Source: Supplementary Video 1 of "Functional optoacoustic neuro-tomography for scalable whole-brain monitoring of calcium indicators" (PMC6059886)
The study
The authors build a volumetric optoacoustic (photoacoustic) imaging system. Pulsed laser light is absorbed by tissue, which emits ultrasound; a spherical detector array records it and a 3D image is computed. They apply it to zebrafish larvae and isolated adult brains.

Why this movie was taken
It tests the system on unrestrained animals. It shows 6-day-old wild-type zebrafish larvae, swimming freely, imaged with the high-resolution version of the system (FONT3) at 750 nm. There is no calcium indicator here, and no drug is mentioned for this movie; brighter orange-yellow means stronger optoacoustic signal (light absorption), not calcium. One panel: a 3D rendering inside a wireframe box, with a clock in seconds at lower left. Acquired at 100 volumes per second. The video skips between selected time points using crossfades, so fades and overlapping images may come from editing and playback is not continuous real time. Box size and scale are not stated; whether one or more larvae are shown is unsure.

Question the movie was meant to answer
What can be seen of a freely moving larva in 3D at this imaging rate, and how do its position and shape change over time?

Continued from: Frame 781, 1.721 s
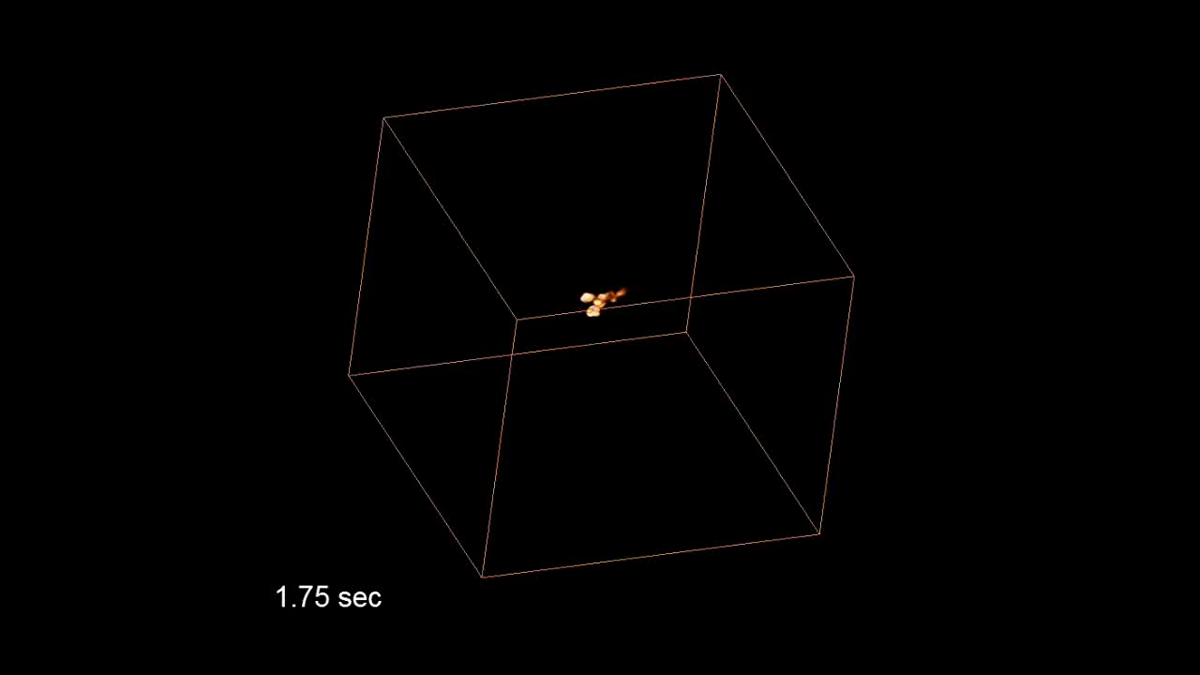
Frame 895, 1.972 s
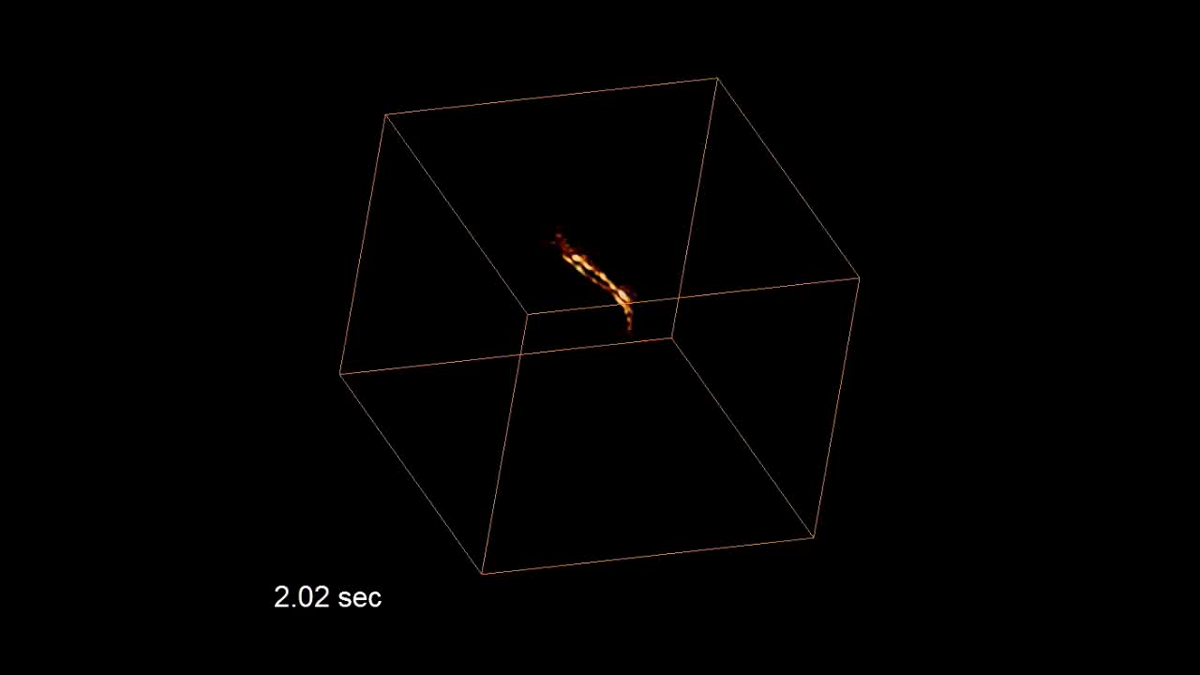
The larva glides, slowing overall, and then breaks the glide with an abrupt turn as its clip fades. The two eyes advance by roughly half a visible body length by 1.85 s, quickly at first and then by small, uneven steps, as drag would slow a body after propulsive beats stop. The thin tail comes into view behind the head, probably as the body levels or turns. At 1.88 s the body is suddenly compact, and by 1.89 s it is stretched out with its bulkier end on the opposite side. One-sided trunk contraction could swing it round like this, although overlap with the next clip makes the pose less certain.

The incoming larva first lies straight, with two round absorbers, very probably the eyes, at one end. By 1.95 s its trunk bends and the head turns to one side; by 1.98 s it is a deep curve toward that same side, and by 1.99 s the front trunk is straight on a new heading with the tail still hooked. The tail then lies on the other side at 2.01 s and is hooked back at 2.02 s. So this is a turn that runs straight into left-right tail beating, with little net travel, not a single unbending. Two beaded lines now run side by side, probably melanophore stripes separated in view by a small roll.

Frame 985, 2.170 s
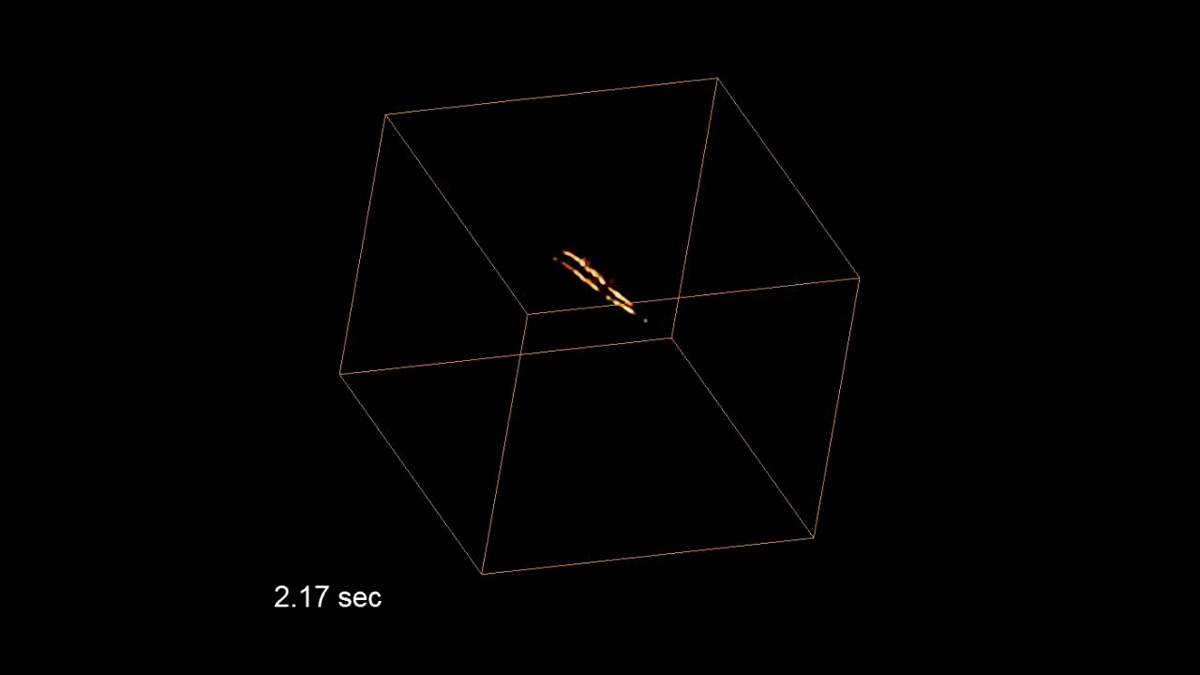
The larva keeps beating its tail almost in place, and the beats shrink steadily to the end. The trunk takes an S at 2.04 s, arches at 2.05 s, and lies nearly straight at 2.06 s; the same three poses return at 2.07, 2.08 and 2.09 s, so one cycle lasts about 30 ms, roughly 33 Hz, although three volumes per cycle cannot exclude a faster beat. The straight trunk I described at 2.02 s was therefore one phase of this beat. Arches recur near 2.11 to 2.12 s and again, more weakly, at 2.15 to 2.16 s, so the nearly straight pose at 2.17 s may also be only a phase, and a true rest is not shown. The rear trunk's side-to-side swing is about a tenth of the visible body length near 2.05 to 2.09 s and becomes much smaller by the end.

Alternating trunk contractions that weaken as spinal drive falls would explain this decline. The beat rate fits the range of routine larval swimming in other work (PMC3679480). Drag, or pectoral fins acting as brakes, could hold back travel, but neither can be seen.

Two beaded lines run nearly parallel, probably two of the larva's melanophore stripes, separated in view by slight roll. The presumed head patches come and go within tens of milliseconds, too fast for melanin to change, so orientation or detection is likelier.

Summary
The larvae move by contracting left and right trunk muscle in turn under hindbrain and spinal control, as known from other work. Here only the motion is visible, probably through melanin in the eyes and melanophore stripes. A larva first holds still, then bends into a C and straightens facing nearly the opposite way in this view (0.03 to 0.10 s). After a rest of about 0.17 s it makes another deep turn onto a new axis (0.31 to 0.38 s). The next clips show sustained tail beating about every 30 ms with a nearly still head (0.49 to 0.89 s, with a cut), which quickens and ends in a whole-body C at 0.93 s. Later come forward bursts with changing trunk bends (1.06 to 1.15, 1.28 to 1.32 and 1.50 to 1.53 s) and a slowing glide broken by an abrupt turn at about 1.88 s. The last larva turns (1.95 to 1.99 s), then beats its tail almost in place with shrinking strokes until 2.17 s. Crossfades separate the clips, so these may be different larvae, not one continuous behaviour.

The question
The movie answers it partly. A larva's pigmented anatomy can be followed in 3D every 10 ms: probable eyes at 1.28, 1.50 and 1.94 s, paired stripes at 0.82, 1.13 and 2.17 s. Turns show best at 0.04 to 0.10 and 0.31 to 0.38 s, forward travel at 1.06 to 1.12 s, and rhythmic tail beating at 0.49 to 0.70 s. Resting, turning, beating, bursting and coasting can be distinguished, but muscle and neural activity cannot be seen. The missing scale prevents true speeds, two or three volumes per beat is marginal, and a single rendered view confuses bending with roll or pitch. Crossfades hide long paths, and weakly detected heads and tails can vanish.

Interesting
First, from 0.49 to 0.70 s the tail repeats its pose every third volume, about 33 Hz, while the head drifts by only a few percent of the visible length. Swim bouts in other work carry larvae forward by millimetres (PMC3679480), so the thrust may be cancelled by contact with a surface or by pectoral fins. My confidence is high in the repeat, moderate in 33 Hz because 67 Hz could alias to it, and low in the cause. High-speed video of tail, fins and chamber walls, synchronised with the volumes, would test it.

Second, that beating seems to speed up, switching side every 10 ms from 0.89 s, before a C that includes the head within one volume at 0.93 s. Similar 10 ms reversals occur at 1.13 to 1.14 s and 1.51 to 1.53 s. This could reflect recruitment of fast muscle and an escape-like command, but aliasing or roll could mislead, so confidence is low. Imaging at 500 to 1000 frames per second, with motor-nerve recordings in restrained larvae, would help.

Third, several abrupt turns occur with no stimulus described. The 750 nm pulses, through heat, sound or residual light sensitivity, might provoke them, or they may be spontaneous; selection of informative moments by the editors also makes them look common. Bout rates with the laser on, off and at lower energy, in wild-type and blind or deaf larvae, would separate these causes.

